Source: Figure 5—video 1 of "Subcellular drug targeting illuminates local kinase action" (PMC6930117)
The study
The authors built LoKI, a genetically encoded platform that holds kinase inhibitor drugs at a chosen place in the cell. A SNAP-tag fused to a targeting domain covalently captures inhibitors carrying a chloropyrimidine (CLP) group. Here the PACT domain directs the tag to centrosomes, and the drug is CLP-BI2536, an inhibitor of Polo-like kinase 1 (Plk1).

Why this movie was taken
To try the method in a living animal. Zebrafish embryos were injected at about the 2-cell stage with the active platform (LoKI-on), a microtubule marker and CLP-BI2536 (250 nM), then imaged live at about 50% epiboly, about 5 h after injection, on a spinning-disk confocal (40x objective). White is EMTB-3xGFP, which binds microtubules; magenta is mCherry-tagged LoKI-on. Three panels side by side show three separate cells, each under a label printed by the authors; all are drug-treated LoKI-on, with no control panel. Frame interval, total duration and scale are not given, and the panels may not share a time base.

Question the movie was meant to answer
What do the microtubules and spindle of each embryonic cell do over time when a Plk1 inhibitor is directed to centrosomes?

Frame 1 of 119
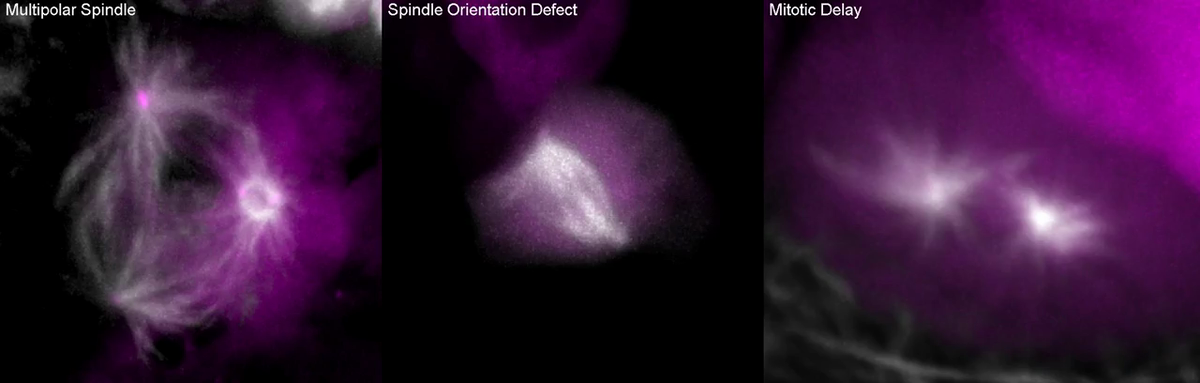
These are blastomeres of a gastrulating zebrafish embryo, each dividing with a spindle built from microtubules (EMTB-3xGFP) and normally organised by two centrosomes. From other work, Plk1 at centrosomes drives their maturation: it promotes recruitment of pericentriolar material and γ-tubulin, which nucleate more microtubules (PMC2695007), and it helps centrosomes separate and spindles become bipolar. Here PACT anchors LoKI-on at centrosomes so that captured CLP-BI2536 blocks Plk1 mainly there. LoKI-on also fills the cytoplasm and varies between neighbours, as expected from mosaic inheritance of the injected material, so drug-capturing capacity probably varies too.

All three cells already have mitotic-type arrays. In the cell labelled multipolar, curved bundles link three microtubule foci around a dark centre that excludes both EMTB and LoKI-on, so it is more likely a cytoplasmic inclusion or a gap than chromosomes, though DNA is unmarked. One pole carries a compact LoKI-on spot, the most distant focus a spot with about a third of that contrast, and the remaining pole is a microtubule ring bearing two spots, perhaps separated centrioles or fragmented pericentriolar material. All three foci therefore probably contain centrosomal material. The second cell has a bipolar, fusiform spindle, but its orientation defect cannot be judged from one frame. The third holds two bright, close asters without a clear spindle between them, consistent with prophase or early prometaphase; delay can only be shown by time. Without a control, attributing any of this to Plk1 inhibition rests on the study's other experiments.

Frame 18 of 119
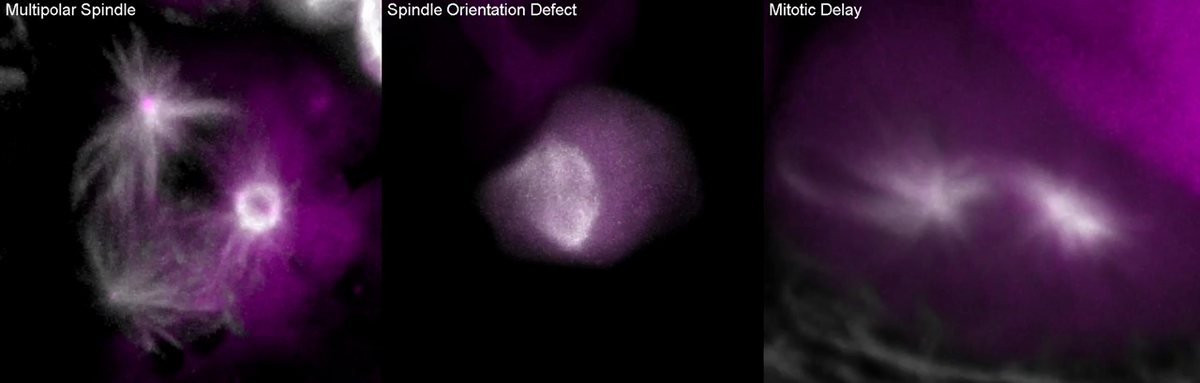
All three cells keep mitotic-type arrays and are remodelling their microtubules without dividing. In the multipolar cell, three poles persist, so the extra pole was not a passing shape. EMTB-marked bundles joining them weaken: the arc between the LoKI-on-marked pole and the ring pole thins and fibres become shorter fans, probably through microtubule turnover, possibly early anaphase or focal drift. The ring stays hollow and about the same size, but its two LoKI-on spots give way to one faint patch on its inner edge, weakening my separated-centriole reading.

The second cell's spindle turns by roughly 20-25° and becomes shorter and rounder. The movie shows a new image only every sixth frame, so the turn looks stepwise but may be smooth. Dynein pulling on astral microtubules at the cortex normally rotates spindles; in human cells acute Plk1 inhibition raises cortical dynein and NuMA and disturbs orientation (PMC6240335), so a turning spindle would fit the drug. Tilting out of the focal plane could also shorten this one, and rotation alone is not a defect.

In the third cell, the centrosomes move modestly apart (by about 15%), an arched microtubule bridge forms between them, and the brighter compact aster becomes an elongated fan. Spindle assembly is therefore progressing, perhaps around unmarked chromosomes beneath the arch, but a fusiform spindle is not yet established.

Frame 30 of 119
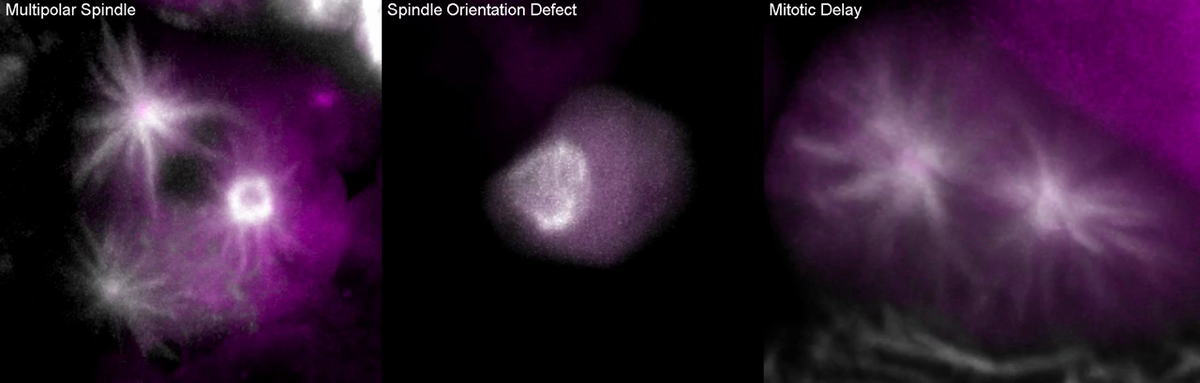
The third cell shifts its microtubules from a spindle-like arrangement to two separate asters. The arch between the centrosomes breaks up by about frame 24, then long astral fibres spread in all directions, some toward the cortex, while centrosome spacing barely changes. My earlier reading of steady spindle assembly was premature. The bridge may not have been stably captured by chromosomes, fitting a stalled prometaphase; alternatively, falling Cdk1 activity at mitotic exit enlarges asters in other embryos, but no furrow appears here.

The multipolar cell follows a partly similar path. Its long outer bundles fade to less than half their brightness and its two non-ring poles become more star-like, yet the arc to the ring pole re-forms faintly from frame 24, so that link had not been lost for good. The ring keeps its size and brightens along with the other poles. All three cells still form asters, which Plk1-inhibited cells can also do; the more telling sign is that their poles are apart, since strong Plk1 inhibition usually gives monopolar spindles in cultured cells (PMC5701047). Inhibition may be partial or may have begun after the centrosomes separated. Poles do not move apart, weakening the anaphase interpretation.

The second cell's array keeps turning the same way, to roughly 50° from its starting axis, as it shrinks into a rim-bright oval near the cell's narrow end. Rotation continues in projection, but tilting toward the viewing axis or disassembly could explain the rounding, so its bipolarity is now less certain.

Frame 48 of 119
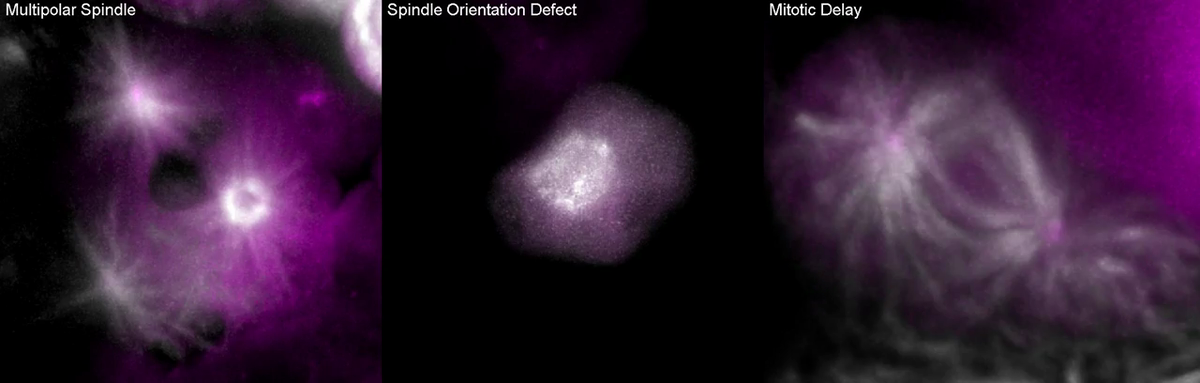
The third cell rebuilds a connection between its centrosomes. Compact LoKI-on spots now mark both poles, which move apart by about a third, and from about frame 39 curved EMTB-marked bundles enclose an oval, microtubule-poor space between them. Sliding and pushing by antiparallel microtubules, or dynein pulling on the asters, could separate them. LoKI-on is not depleted in the oval; it is at least as strong there as in the outer cytoplasm. That slightly favours a young spindle in mixed cytoplasm over microtubules wrapping an intact nucleus, although I do not know how well nuclei exclude LoKI-on. Repeated remodelling without cleavage would fit delay.

The second cell's array turns further, to roughly 60° from its first axis by frame 42, while moving toward the cell centre. It then loses its rim and becomes a patchy cluster at frame 48. A spindle turning end-on could show bundles as dots; partial disassembly is equally possible.

The multipolar cell keeps three foci, but the arc between the ring and its LoKI-on-marked neighbour is gone by frame 42. The ring keeps its size while fine fibres radiate from it. The neighbouring void still excludes LoKI-on as well as EMTB. Beyond the ring, toward the cell's edge, a compact LoKI-on focus that emerged by about frame 12 has lengthened into a bar without an EMTB array; it probably belongs to an adjoining cell with little EMTB, but membranes are unmarked.

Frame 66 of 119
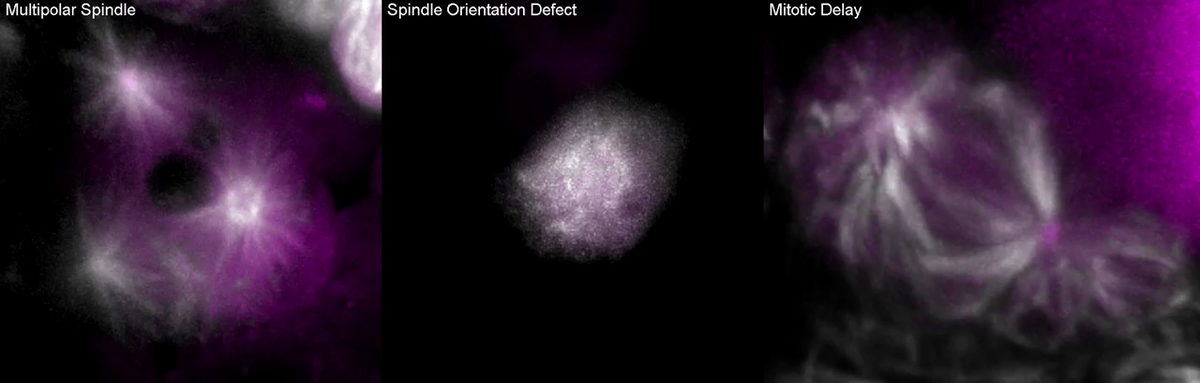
The third cell expands its microtubule cage without dividing. EMTB-marked bundles thicken and bow outward around the oval space, while the centrosomes stay almost equally far apart. Growth and bundling of curved microtubules, rather than further pole separation, probably enlarge it. The pole beside the smaller microtubule-filled lobe stays tightly focused around LoKI-on, while the opposite pole broadens and its LoKI-on spot blurs. Bundles now cross the oval, but without a DNA marker I cannot tell spindle fibres from microtubules draped over a nucleus.

The multipolar cell starts to spread its poles. The pole that carried the brightest LoKI-on spot moves away from the ring pole by nearly a fifth, while the third focus keeps its distance from both. Cortical pulling on its aster could draw it outward now that the arc joining it to the ring has gone. The ring stays hollow through about frame 65, then shrinks slightly, dims and fills at frame 66 as radial fibres stand out, becoming more aster-like. The pole may be reorganising, or the focal plane may now cut the edge of a hollow microtubule shell.

In the second cell, the cluster dissolves into grain spread across a smaller cell profile. Total EMTB signal holds steady, but LoKI-on in a neighbouring cell falls by more than half, so the section is probably nearing the cell surface, although bleaching could contribute. Spindle disassembly remains possible and no orientation can be read now.

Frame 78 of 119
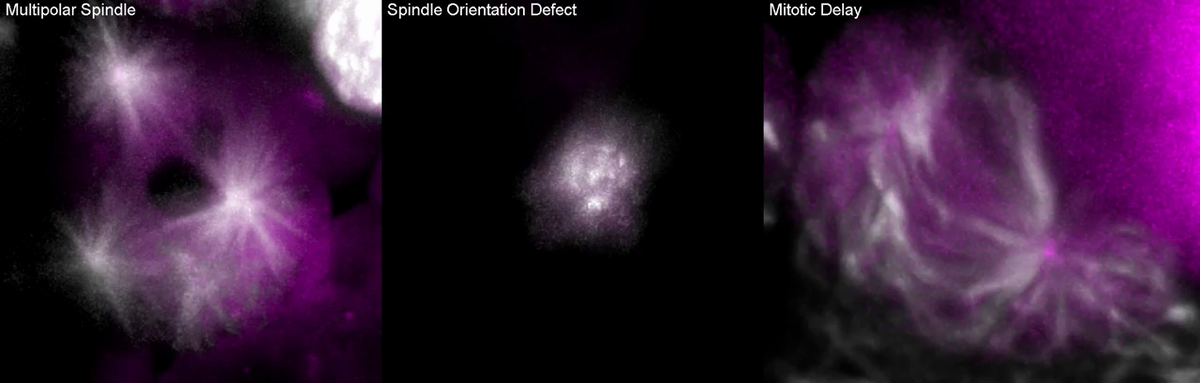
In the multipolar cell, all three foci become well-developed asters. The former ring pole fills in by frame 72 and sends out long, straight EMTB-marked fibres, while the other two poles gain denser radial arrays. Each focus therefore behaves as an active microtubule-organising centre, and the ring was a passing state or one optical section through it. No furrow appears, so enlarged asters alone do not show mitotic exit. The void flattens only slightly beside the growing aster, and no microtubules enter it although they now surround it. It lies within LoKI-on-containing cytoplasm, so it may be an inclusion such as a yolk granule or vacuole, or a gap cut in section.

In the second cell, the dispersed grain gathers into patches, then into a cluster with a separate compact focus by frame 78. The cell profile shrinks by about a third, its total EMTB signal falls by nearly half and LoKI-on in the neighbour almost vanishes. The focal section is therefore probably leaving this cell, so the cluster may be a different level of the array rather than microtubules reassembling around a pole; spindle orientation remains unreadable.

The third cell keeps its cage and remains undivided, but bundles loosen around the broad pole. The opposite pole stays focused at LoKI-on and extends longer fibres into the smaller lobe, so anchoring there persists while the array reorganises.

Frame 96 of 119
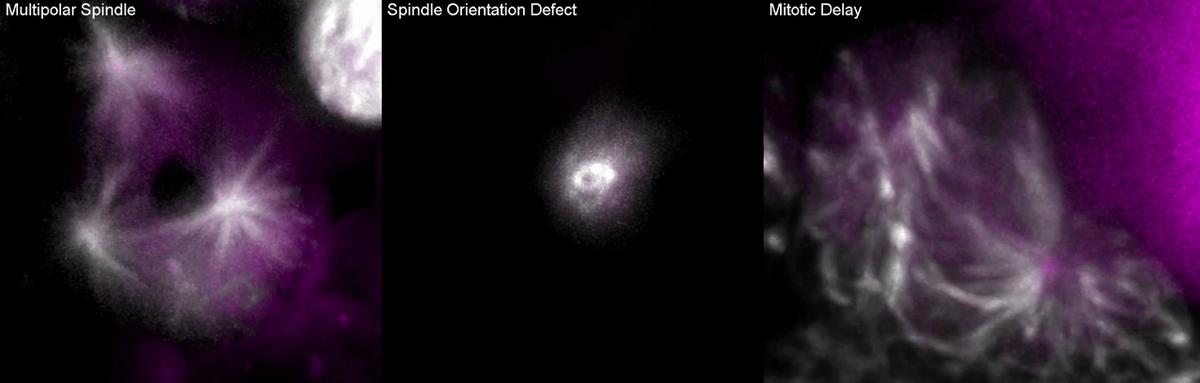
The second cell's visible microtubules gather into a compact EMTB ring with a dark centre, first clear at frame 90, as grain around it clears. The image does not change after that, so its persistence is unknown. The cell profile is now less than half its first size, so the plane probably cuts only one end of the cell. Microtubules may be reorganising around a pole, or a spindle is being viewed end-on. The latter would fit the authors' orientation label, but one focal plane cannot establish the axis, and the multipolar cell's earlier ring later looked like an aster.

The multipolar cell keeps three active poles. The former ring pole and one neighbour stay linked by a microtubule band below the void. That neighbour sharpens and, by frame 90, sends fibres toward the third pole, re-forming a link along the side where the early outer bundles had run. The third pole becomes more diffuse and moves still farther from the former ring pole. The void persists and is nearly round.

The third cell remains undivided as its cage loosens: the outer bundle fades and the broad pole frays into short bundles and bright knots. LoKI-on still marks the focused pole and fibres converge there, so anchoring persists. This fits continued remodelling without cleavage, though focal drift could contribute.

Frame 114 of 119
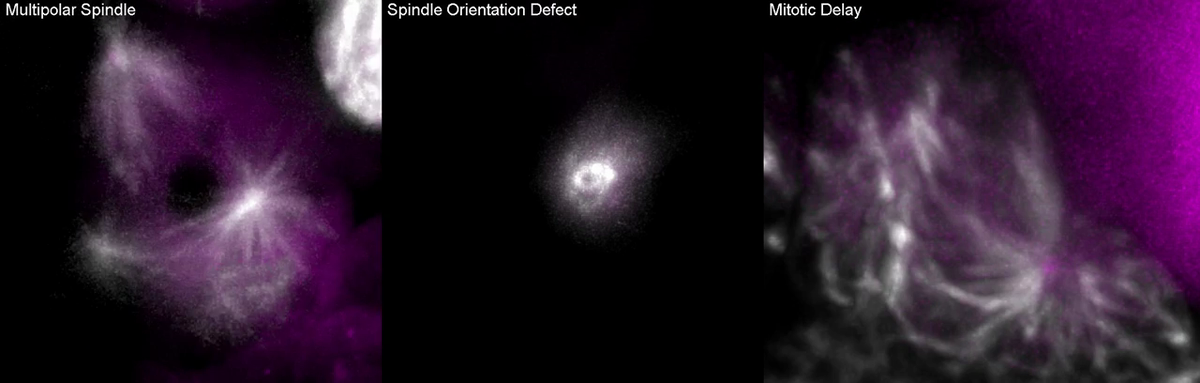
The multipolar cell keeps remodelling around three poles and still shows no furrow. Its largest aster loses a long outward fibre by frame 102, and by frame 114 its focus is elongated along the microtubule band leading to the neighbouring pole. That neighbour dims and loses the fibres it had sent toward the third pole. The third pole instead extends a longer fan inward, clear by frames 108-114, and drifts slightly farther from the largest aster. Microtubule growth and bundling are probably shifting fibres among the poles without resolving them into a bipolar axis, although poles moving through the focal plane could contribute. The void stays round and free of both EMTB and LoKI-on, so it remains unidentified.

The other two cells show exactly the same microtubule arrays throughout, down to fine fibres: the second cell has not changed since frame 90, nor the third since frame 96. Living microtubules would not stay that fixed, so these recordings have ended on held images. This stillness is not evidence of arrest, and neither cell's later fate is shown.

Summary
Blastomeres build spindles from microtubules nucleated at centrosomes. From other work, centrosomal Plk1 supports their maturation, separation and bipolarity; PACT-anchored LoKI-on should block it there using captured CLP-BI2536.

The movie shows a new image only every sixth frame: twenty time points for the multipolar cell, sixteen for the second (ending at frame 90) and seventeen for the third (ending at frame 96).

The multipolar cell starts with three foci linked by curved bundles. The outer bundles fade by frame 30; the arc between the LoKI-on-marked pole and the ring pole fades, returns and is gone by frame 42, leaving star-like poles. The ring-shaped pole fills in between frames 66 and 72. From frame 48 the LoKI-on-marked pole moves away from that pole, ending about 30% farther than at the start. Fibres then shift among the three poles, still unresolved at frame 114, without cleavage.

The second cell's fusiform spindle rotates in projection by 20-25° by frame 18 and roughly 60° by frame 42 while rounding into a rim-bright oval. It disperses by frame 66 and a compact ring appears at frame 90, as the section probably leaves the cell.

The third cell loses an early microtubule bridge and forms two broad asters by frame 30. It rebuilds a connection from about frame 39, expands it into a cage by frame 66, then loosens it without dividing. All three cells still form asters and none is monopolar, so Plk1 inhibition may be partial or late, but this movie cannot measure it.

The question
The movie answers the question partly. Multipolarity is clearest: three foci persist from frame 1 to frame 114 (see frames 30, 78 and 114), although their centriole content is unknown and membranes are unmarked. The third cell repeatedly remodels without cleavage (frames 1, 30, 66 and 78), which fits delay, but with no frame interval or DNA marker neither its duration nor its mitotic stage can be measured. For the orientation defect, the early turn is measurable (frames 1-42) and fits work in human cells, where acute Plk1 inhibition raises cortical dynein and disturbs orientation (PMC6240335); after frame 48, tilting, disassembly and a leaving section cannot be separated. With no control panel, and one cell per phenotype, the movie illustrates abnormalities consistent with centrosomal Plk1 inhibition but cannot establish their cause. The same study's movie of human U2OS cells, given Plk1 and Aurora A inhibitors together, does include LoKI-off: that cell had separated its chromosomes by about 65 minutes, the average LoKI-on cell by about 80 and a strongly delayed one by about 200.

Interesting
1. One pole of the multipolar cell is a hollow microtubule ring of nearly constant size that later becomes an aster (frames 1-72). The ring may be a shell of pericentriolar material reorganising, or an optical section. I am moderately sure of the change, unsure of its cause. Z-stacks with γ-tubulin and centrin markers would test it.

2. That cell's poles carry unequal LoKI-on: one bright spot, two spots on the ring, and at the third focus a faint spot with about a third of the bright one's contrast, visible until about frame 21 (frames 1 and 18). Centrosomal material, and so drug, may be divided unevenly, or the poles may lie at different depths; the bright spot also fades by frame 36. I am confident of the faint spot, unsure of its meaning. Centrin imaging, and cutting each focus with a laser, would help.

3. The third cell alternates between linked poles, separate asters and a curved cage (frames 1, 30 and 66). This could mean failed chromosome capture, or mitotic exit without cleavage and microtubules wrapping a nucleus; LoKI-on inside the oval (frame 48) slightly disfavours an intact nucleus. I am confident of the sequence, not its meaning. Histone and nuclear-envelope markers plus a Cdk1 sensor, compared with LoKI-off and undrugged cells, would distinguish these.

